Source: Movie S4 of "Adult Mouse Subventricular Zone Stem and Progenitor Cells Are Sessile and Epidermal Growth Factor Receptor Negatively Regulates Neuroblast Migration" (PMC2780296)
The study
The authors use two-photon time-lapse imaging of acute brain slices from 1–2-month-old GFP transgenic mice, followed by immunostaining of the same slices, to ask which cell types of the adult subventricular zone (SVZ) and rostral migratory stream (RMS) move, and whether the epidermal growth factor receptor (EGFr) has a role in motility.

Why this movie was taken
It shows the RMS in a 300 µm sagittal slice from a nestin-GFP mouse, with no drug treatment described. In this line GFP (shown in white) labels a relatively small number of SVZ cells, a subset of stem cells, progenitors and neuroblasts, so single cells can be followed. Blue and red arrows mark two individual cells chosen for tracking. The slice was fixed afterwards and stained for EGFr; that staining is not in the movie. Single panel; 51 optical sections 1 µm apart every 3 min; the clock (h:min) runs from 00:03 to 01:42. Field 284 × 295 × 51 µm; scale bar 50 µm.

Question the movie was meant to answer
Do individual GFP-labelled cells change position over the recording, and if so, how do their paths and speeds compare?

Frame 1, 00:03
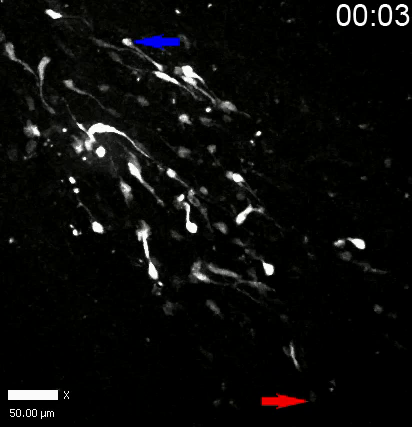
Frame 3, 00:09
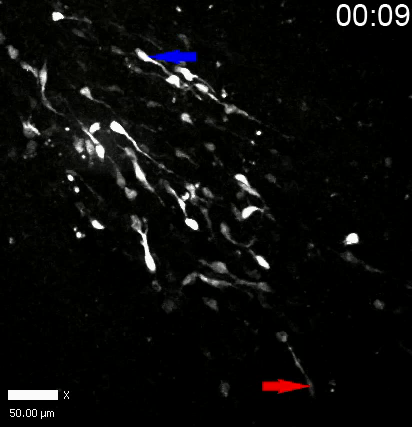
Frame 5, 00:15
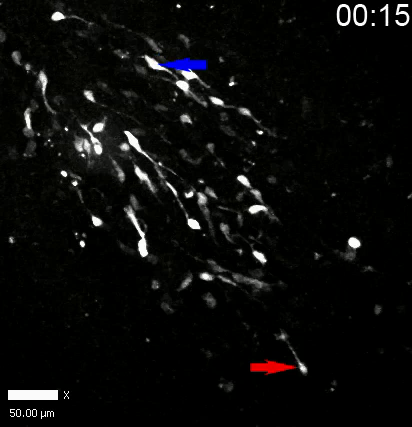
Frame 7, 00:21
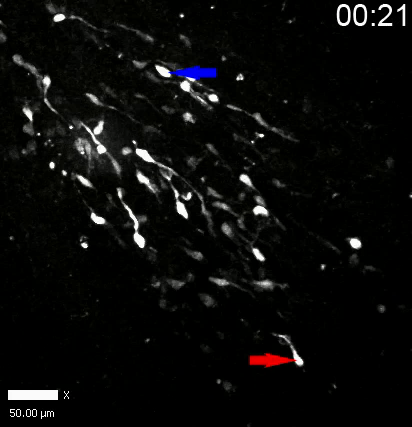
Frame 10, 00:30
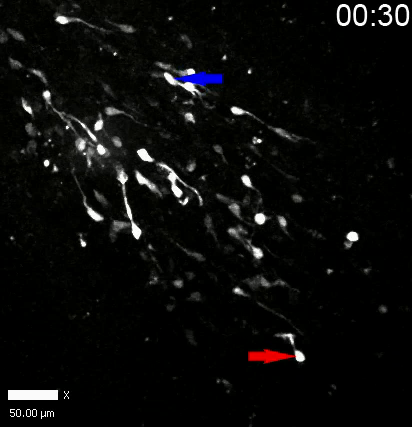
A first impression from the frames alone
An unmarked cell travelling against the blue cell covers a similar or greater distance. Seen: a bright soma with a long leading process can be followed from the lower part of the stream, past a slow phase around frames 13-16, to the bright cluster by frame 25. My estimate from the scale bar is about 160 µm net over those 72 min, against roughly 130 µm for the blue track over the same interval. A bright soma continues beyond the cluster afterwards, though identity is less safe there. Established knowledge: net RMS flow is toward the olfactory bulb. Inference: the opposite traffic includes persistent, long-range, fast migration and is not only exploration or brief reversal. The red arrow therefore does not represent all cells heading that way.

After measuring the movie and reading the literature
Newborn brain cell runs straight against the stream
In this mouse brain slice one unmarked young cell crawled nearly straight for about 97 to 108 micrometres in 66 to 72 minutes against most of its moving neighbours, roughly matching the cell the authors chose as their example of a migrating cell.

Newborn neurons leave the subventricular zone and crawl along the rostral migratory stream to the olfactory bulb. The authors marked one fast, straight cell (blue) and one slow, wandering cell (red). The reader noticed an unmarked cell going against blue over a similar distance.

First the weak points. No z data, bulb mark or stain of this cell is available, so 3D path, direction in the brain and cell type are untested. Automatic linking cannot carry the cell through frame 24: a tracker seeded in frame 1 follows it to frame 23 at 4 of 4 thresholds, then sticks to another soma; backward runs failed in 4 of 4, and one-to-one linking broke early in 14 of 15 settings. The competing soma is stationary and separately detected in all frames 15-29, and by eye the target's process stays attached, so one identity to frame 25 is likely; later frames are less safe.

What is seen is one cell in one slice. Over frames 1-23 it gains 140 pixels net on a 143-pixel path; blue gains 102 on 135. Over frames 1-25 it gains 157 on 161, blue 128 on 161. Its lead depends on the end frame: blue is ahead for most end frames up to 16 and at the last. The two are comparable; neither is faster. Pauses fall near frames 12-15 and 24-28.

The micrometres need correcting. The drawn bar implies 1.0 um per pixel, the stated field 0.69, and the paper's plotted blue steps match the movie at 0.67-0.69 with a one-frame offset. The run is about 97-108 um, not 160. Its speed, about 93 um/h, lies near the paper's EGFr-negative class (83 +/- 7).

Two hand-seeded neighbours climb the same side for 55 and 62 um. Automatic linking gave 21 fragments going blue's way and 10 against, versus 1-5 in shuffled frames. Counter-fragments were slower and less straight. So red does not stand for every cell going that way, but the two directions are not equal as groups.

That blue heads for the bulb is inferred from the layouts in Figs 2 and 6 and Movie S6. No other movie gave a usable test.

The source does not report this: its index ignores direction, and Fig. 5 plots only the arrowed cells. Published control slices show about 70% net bulbward migration (PMC4324876), so counter-moving cells are expected. What remains is a clear single example in 1-2-month-old tissue. Whether it is a distinct mode is open.

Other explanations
(1) Two or more cells joined in one track: 0.03 for f1-23, 0.1 for f1-25, about 0.25 for f25-34. For: automatic linking fails at f24 in every run that reached it, somas are stacked, no z. Against: the competing soma is stationary and separately detected f15-29, and the process stays attached to the target soma by eye.
(2) Slice-specific behaviour (cut chains, altered cues) rather than normal in-vivo traffic: 0.35 as a contributor; nothing here separates it.
(3) The slice is displayed the other way round, so the target is the bulbward cell: 0.1. Against: majority direction and the layout in Figs 2C-D, 6E and the S6 inset.
(4) A local detour along the edge of the stream: 0.2. For: heading is 150 rather than 180 degrees from blue. Against: it does not turn back while followed.
(5) Drift, saturation or repeated frames: <0.02.

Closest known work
PMC4324876 (opened) is nearest: sagittal slices of early postnatal mice; in control medium about 70% of RMS neuroblasts show net migration toward the bulb over 3 h, said to agree with Bagley and Belluscio 2010. Same: direction counted in RMS slices, implying about 30% without net bulbward movement. What is left here: one worked example in a 1-2-month-old mouse of how straight and fast a counter-moving cell can be; the passages read do not say this of the remaining 30%.
PMC2780296 (source, opened): multiple directions in S2, no direction for S4.
PMC4422745 (opened): >95% of control neuroblasts have a process pointing to the bulb in fixed tissue. This counts somewhat against common counter-migration in vivo, and measures shape, not movement.
PMC8583928 and PMC12540379 (opened): passages returned do not describe counter-stream migration.
Nam et al. 2007 (source ref 7) and Bagley and Belluscio 2010 were not found in the search and not read, so prior description there is not excluded.

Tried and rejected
Fully automatic identity through f24-25: failed forward (captured by a stationary soma, 4 of 4), backward (4 of 4 wrong at once) and with one-to-one linking (14 of 15 broke by f10, one reached f23). Automatic tracking of S1, S2, S6 did not beat shuffled controls. Kymograph slope fractions separated poorly from shuffle even in the main movie. A fixed-debris drift check failed because it stayed on its seed; registration is used instead. Rejected claims: target faster than blue (equal paths f1-25, blue ahead at f34), equality of the two directions as groups, and the drawn bar as scale.

